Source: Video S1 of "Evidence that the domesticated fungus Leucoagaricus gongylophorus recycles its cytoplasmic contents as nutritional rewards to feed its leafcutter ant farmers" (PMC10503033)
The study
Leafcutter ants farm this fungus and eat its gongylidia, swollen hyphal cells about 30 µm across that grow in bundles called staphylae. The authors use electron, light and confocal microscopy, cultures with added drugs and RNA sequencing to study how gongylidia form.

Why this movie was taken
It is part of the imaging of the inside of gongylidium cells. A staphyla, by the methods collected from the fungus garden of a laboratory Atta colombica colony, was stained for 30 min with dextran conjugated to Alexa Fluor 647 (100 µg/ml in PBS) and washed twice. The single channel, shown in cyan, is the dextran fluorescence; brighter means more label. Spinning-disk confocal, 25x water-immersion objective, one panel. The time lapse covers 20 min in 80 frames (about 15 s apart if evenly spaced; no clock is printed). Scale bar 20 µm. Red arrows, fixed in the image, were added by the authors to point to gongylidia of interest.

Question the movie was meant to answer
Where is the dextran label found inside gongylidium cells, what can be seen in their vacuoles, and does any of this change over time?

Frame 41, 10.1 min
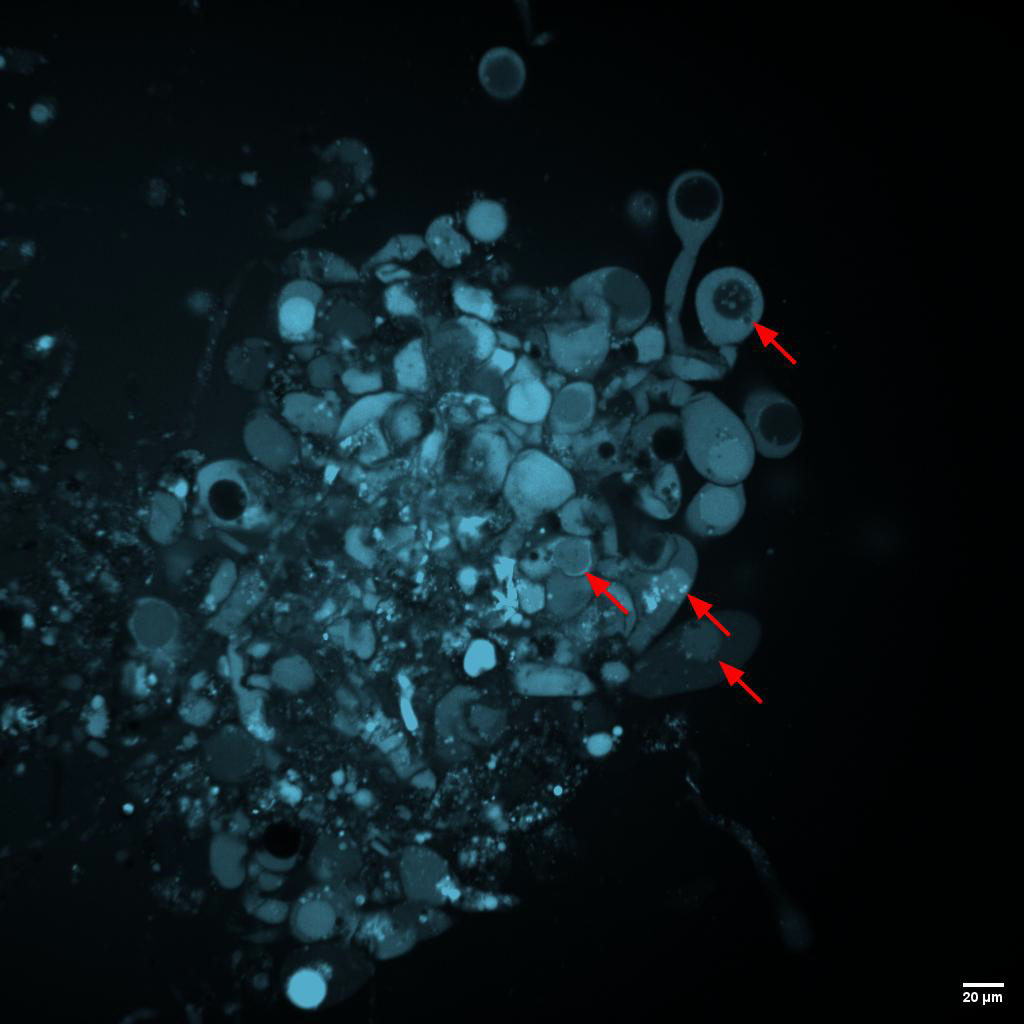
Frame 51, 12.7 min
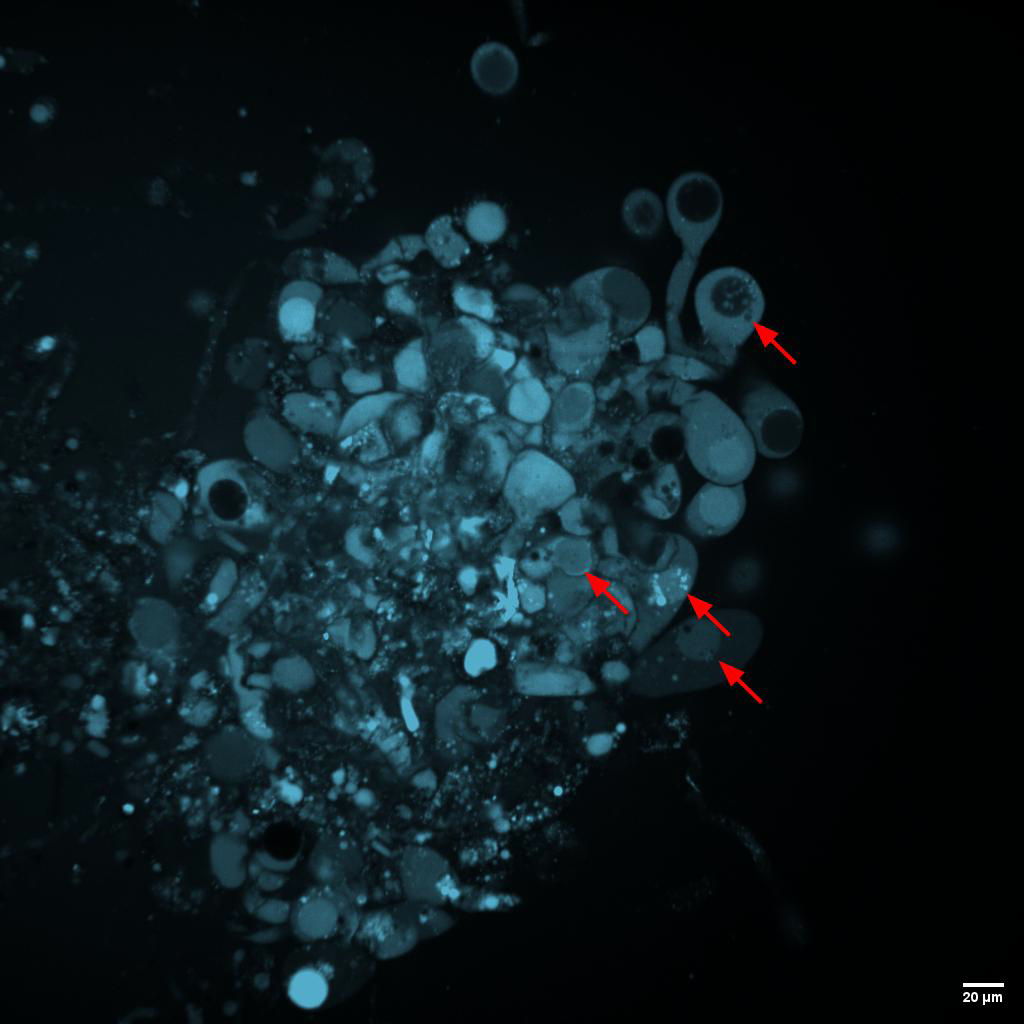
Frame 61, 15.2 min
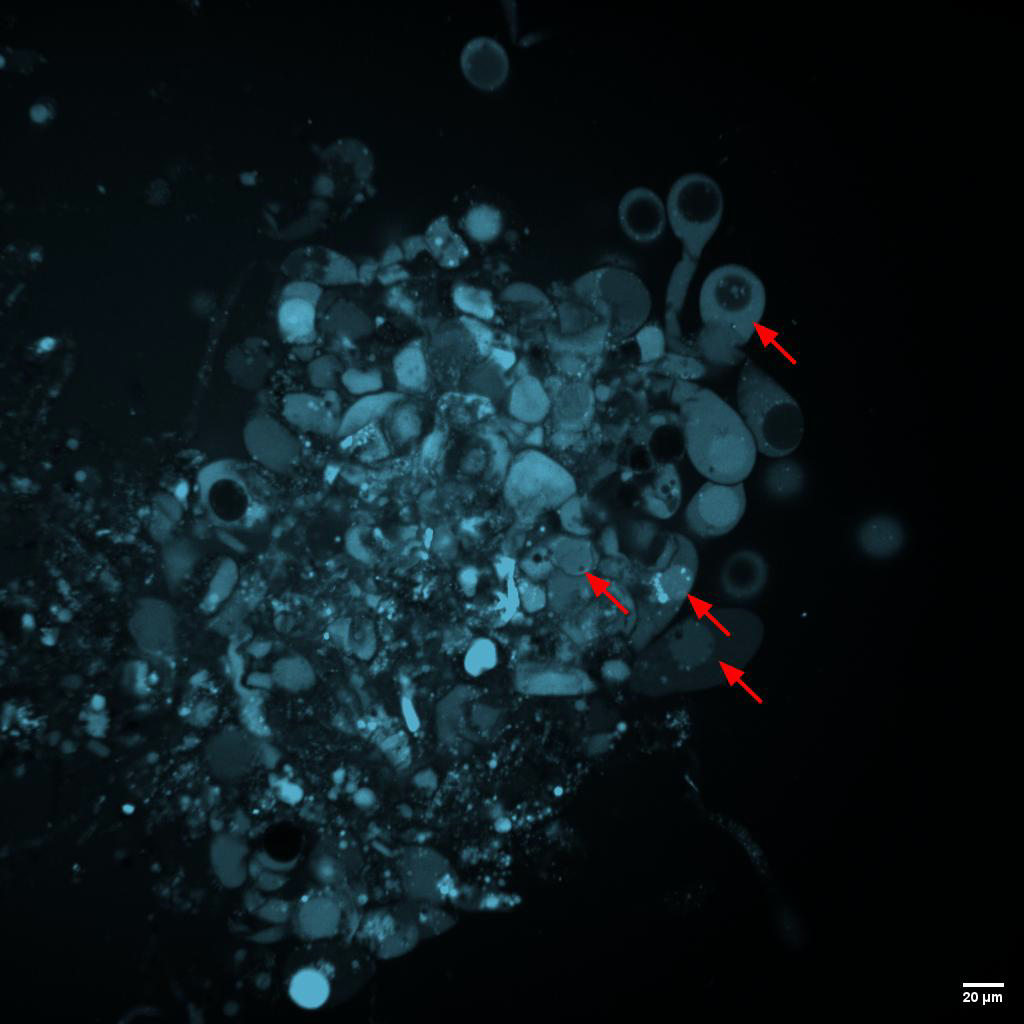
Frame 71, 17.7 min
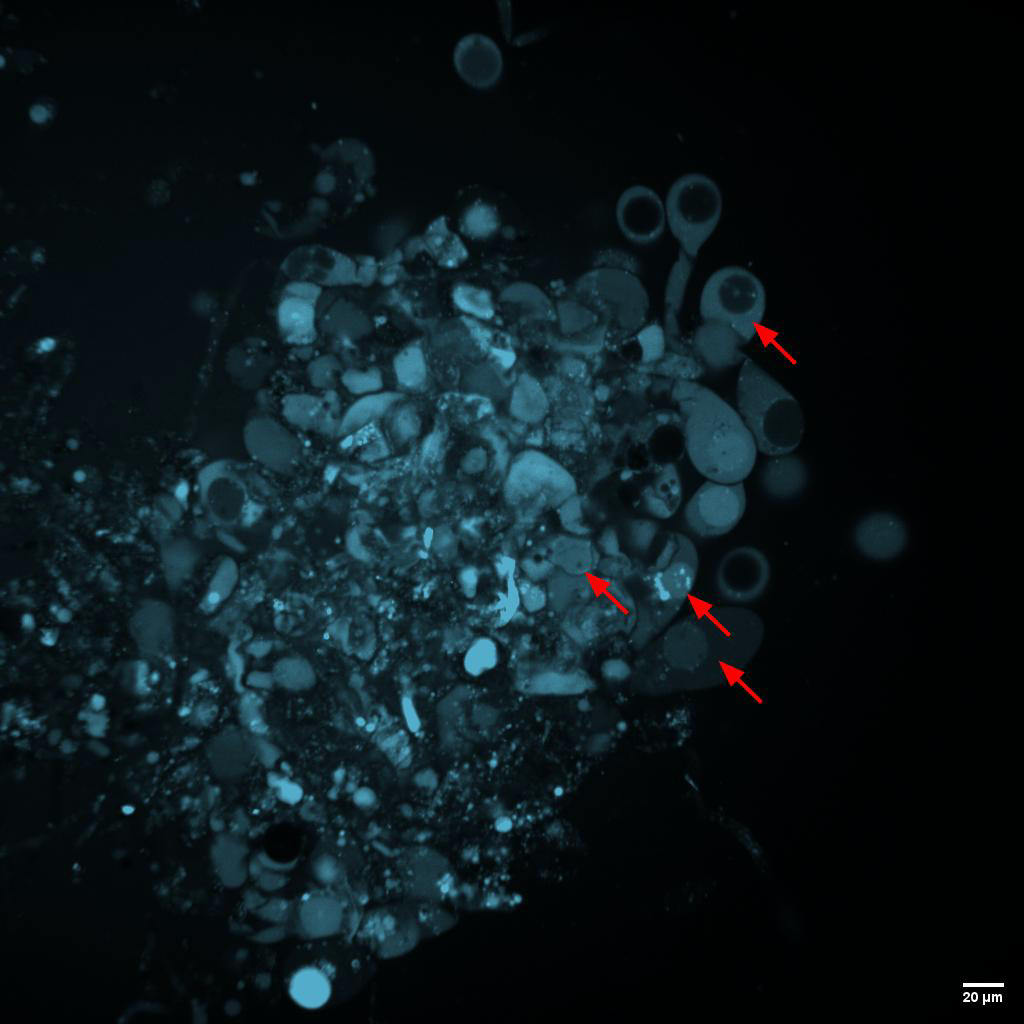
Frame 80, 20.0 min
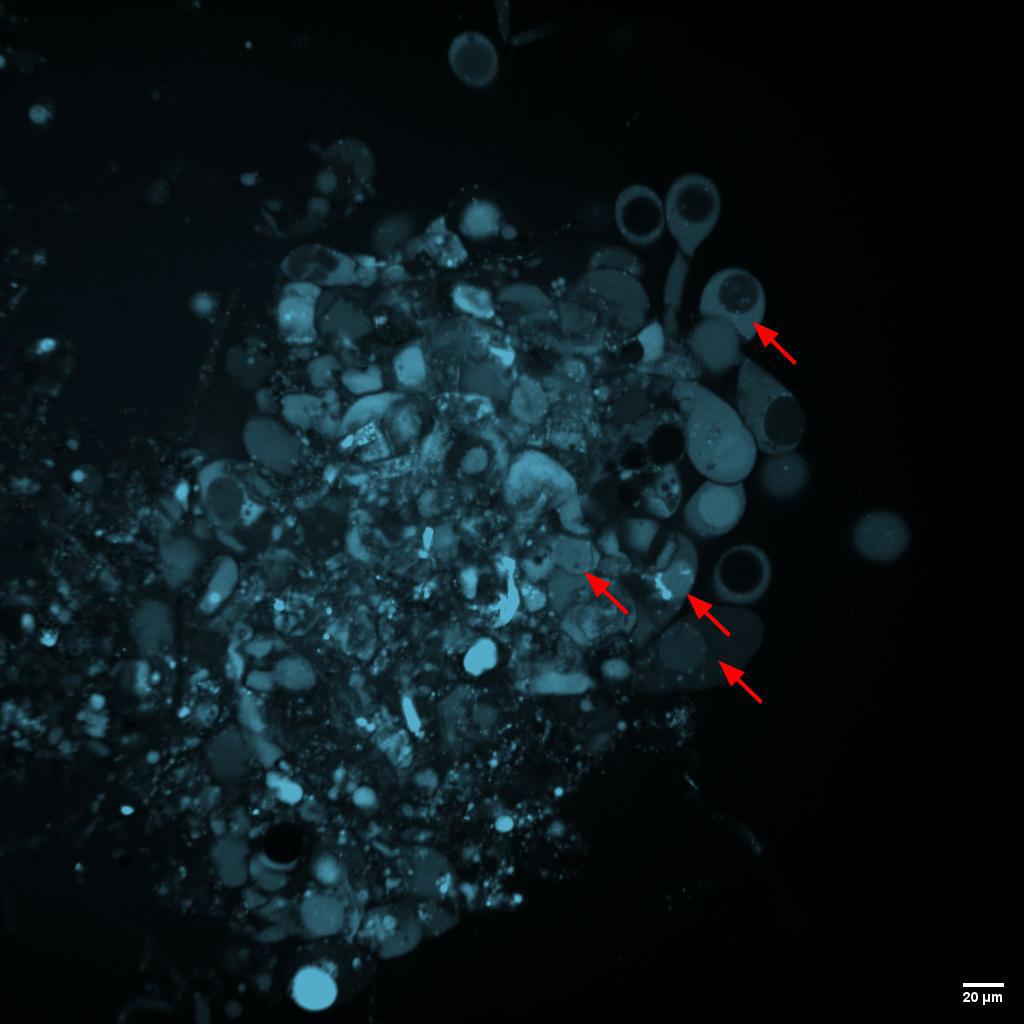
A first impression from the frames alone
One vacuole abruptly admits cytoplasmic label but keeps its outline and fills only partly. Seen: the vacuole excludes label until 16.5 min. By 17.0 min it holds about a third of the cytoplasm's level, and it rises to roughly half to three-fifths by 20 min. The cytoplasm dims meanwhile and the round boundary persists, while most other dark vacuoles stay dark. Inference: the vacuole membrane became partly permeable, with a fast step and then slow equalisation, unlike complete collapse. If gongylidia store enzymes in vacuoles, as reported, this could be a live view of vacuolar contents meeting cytoplasm. Light or harvest damage remains possible.

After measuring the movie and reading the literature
One food-cell vacuole suddenly fills with dye
In one swollen cell of the leafcutter ants' food fungus, a large vacuole that had shut out a dye for over 16 minutes let it in within about 15-30 seconds and then filled slowly while keeping its outline, as if its membrane had sprung a leak, though damage from handling or light is the likeliest cause.

Gongylidia are the swollen cells leafcutter ants eat; each holds a large vacuole thought to store enzymes safely (PMC12483630). Here the cytoplasm carries dextran label, and many vacuoles exclude it.

What cannot be tested comes first. There is one event, one plane, no membrane or lumen dye, no z-stack and no second movie. The test that could be run for label transfer, conservation in the plane, did not balance.

What is seen: in one unarrowed gongylidium, a vacuole about 20 µm wide stays dark for 16 min. Its signal is 20.7 at frame 66, 24.7 at 67, 36.5 at 68 and 54.8 at 80; the main jump is about 26 times the usual scatter. The adjoining crescent of cytoplasm drops from 116.6 to 106.9 as the vacuole jumps, then declines almost three times faster than before. A neighbouring cell is unchanged. With an estimated background removed, the vacuole holds about a fifth of the cytoplasm's level after the step and half by the end; the first reader's 'third' is the raw ratio. Filling is even, area changes by 3-4%, and the vacuole shifts 0.5-0.7 µm within a still wall.

Against a simple reading, the bright lump on the right does not dim, and total in-plane signal rises. Vacuole and lump also move locally as filling starts, so a small focus change is not excluded. But all 6 drift cases viewed brighten gradually and look different, and there is no global jump. Of 20 dark cores compared, 1 filled and 19 did not; 7 more were not examined.

Entry of cytoplasmic label through a suddenly leaky vacuole membrane is the best account, about 80%. The opening itself is inferred. Its cause is untested; injury in an explanted, washed, stained and repeatedly imaged staphyla is most likely, and label throughout the cytosol already hints at damaged cells.

The paper does not describe the event. It takes vacuolar dextran as rapid delivery of cytosol. If the leak reading is right, bulk label reached one vacuole by another route; that says nothing yet about the others. Half-filled vacuoles were present from frame 1 without a lasting step in three measured, and Fig 2E has vacuoles brighter than cytoplasm, which leakage cannot explain.

Vacuole rupture is known in plants and permeabilisation in yeast. My searches found none in gongylidia. It is one new case of a known kind. A vacuole-membrane dye, fast z-stacks, varied light dose and a viability dye would decide it.

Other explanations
1) Focus slide or local movement bringing cytoplasm into the plane (about 10%). FOR: the sample drifts in z, and this vacuole and the adjacent lump shift at frames 66-68. AGAINST: the 6 drift cases are gradual; a slide would not give a flat lumen in a nearly constant outline with crescent dimming. Only a z-stack would exclude it.
2) Fusion with a labelled body or autophagosome (about 6%). FOR: a bright lump with a small dark vacuole touches the side where the boundary moved. AGAINST: no body is seen to vanish, the lump does not dim, and slow equalisation fits a leak better.
3) Unquenching or pH change of label already inside (about 2%). AGAINST: Alexa Fluor 647 is little affected by pH (established knowledge), and it would not dim the crescent.
4) Entry from the medium through a breach to the outside (about 2%). AGAINST: lumen ends above the nearby medium (54.8 vs 20.9).
5) Rescaling, splice or bleaching (<1%). AGAINST: 19 of 20 dark cores unchanged; smooth global mean.

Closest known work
Nearest opened: PMC3466136 (opened, passages), lace plant developmental cell death: vacuole swells, tonoplast ruptures, plasma membrane collapses about 20 min later. Same: live loss of the vacuole barrier. Different: plant; here no swelling beyond 3-4% and no collapse, but only 3 min follow.
PMC8623074 (opened, passages): drug-induced vacuole permeabilisation in yeast, with CMAC dye and Pep4p escaping. Same: a fungal vacuole becoming leaky. Different: chemical trigger, label moving out, population time points.
PMC12483630 (opened, most): gongylidium vacuoles thought to store enzymes; acidic and ROS-excluding; static, no permeabilisation in the parts read.
PMC4694143 (opened, passages): rice host vacuole collapse; plant host.
PMC10503033 (opened): same movie, event not mentioned.
PMC5401879, PMC6206407: abstract openings only.
Left as new: one live, single-cell example in a gongylidium, with a fast step, slow equalisation and a kept outline.

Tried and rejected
Splice or rescaling: none. Focus drift: 6 drift cases are gradual and differ in shape, but local movement at frames 66-68 remains. First step scan ranked this event only 16th, below moving debris and edges; adding uniformity and persistence criteria ranked it first, criteria chosen after seeing the event. In-plane conservation: failed to balance; in-plane signal rose 5.4k at 67-68, and by frame 80 the vacuole gain exceeds trend-corrected ring loss; cannot test 3D conservation. Dark spot in the right-hand lump as same-cell control: stays dark but moves in focus and cell identity is unclear, so not used. Already-filled vacuoles A, B, C: largest single-frame rises 1.8, 3.6, 1.6 with no lasting step like the target. Rises of 5.7 at two other spots (H and leftring) were not sustained; moving bodies or an arriving cell are the likely reason. Background of 18 is an assumption, so corrected ratios are approximate.

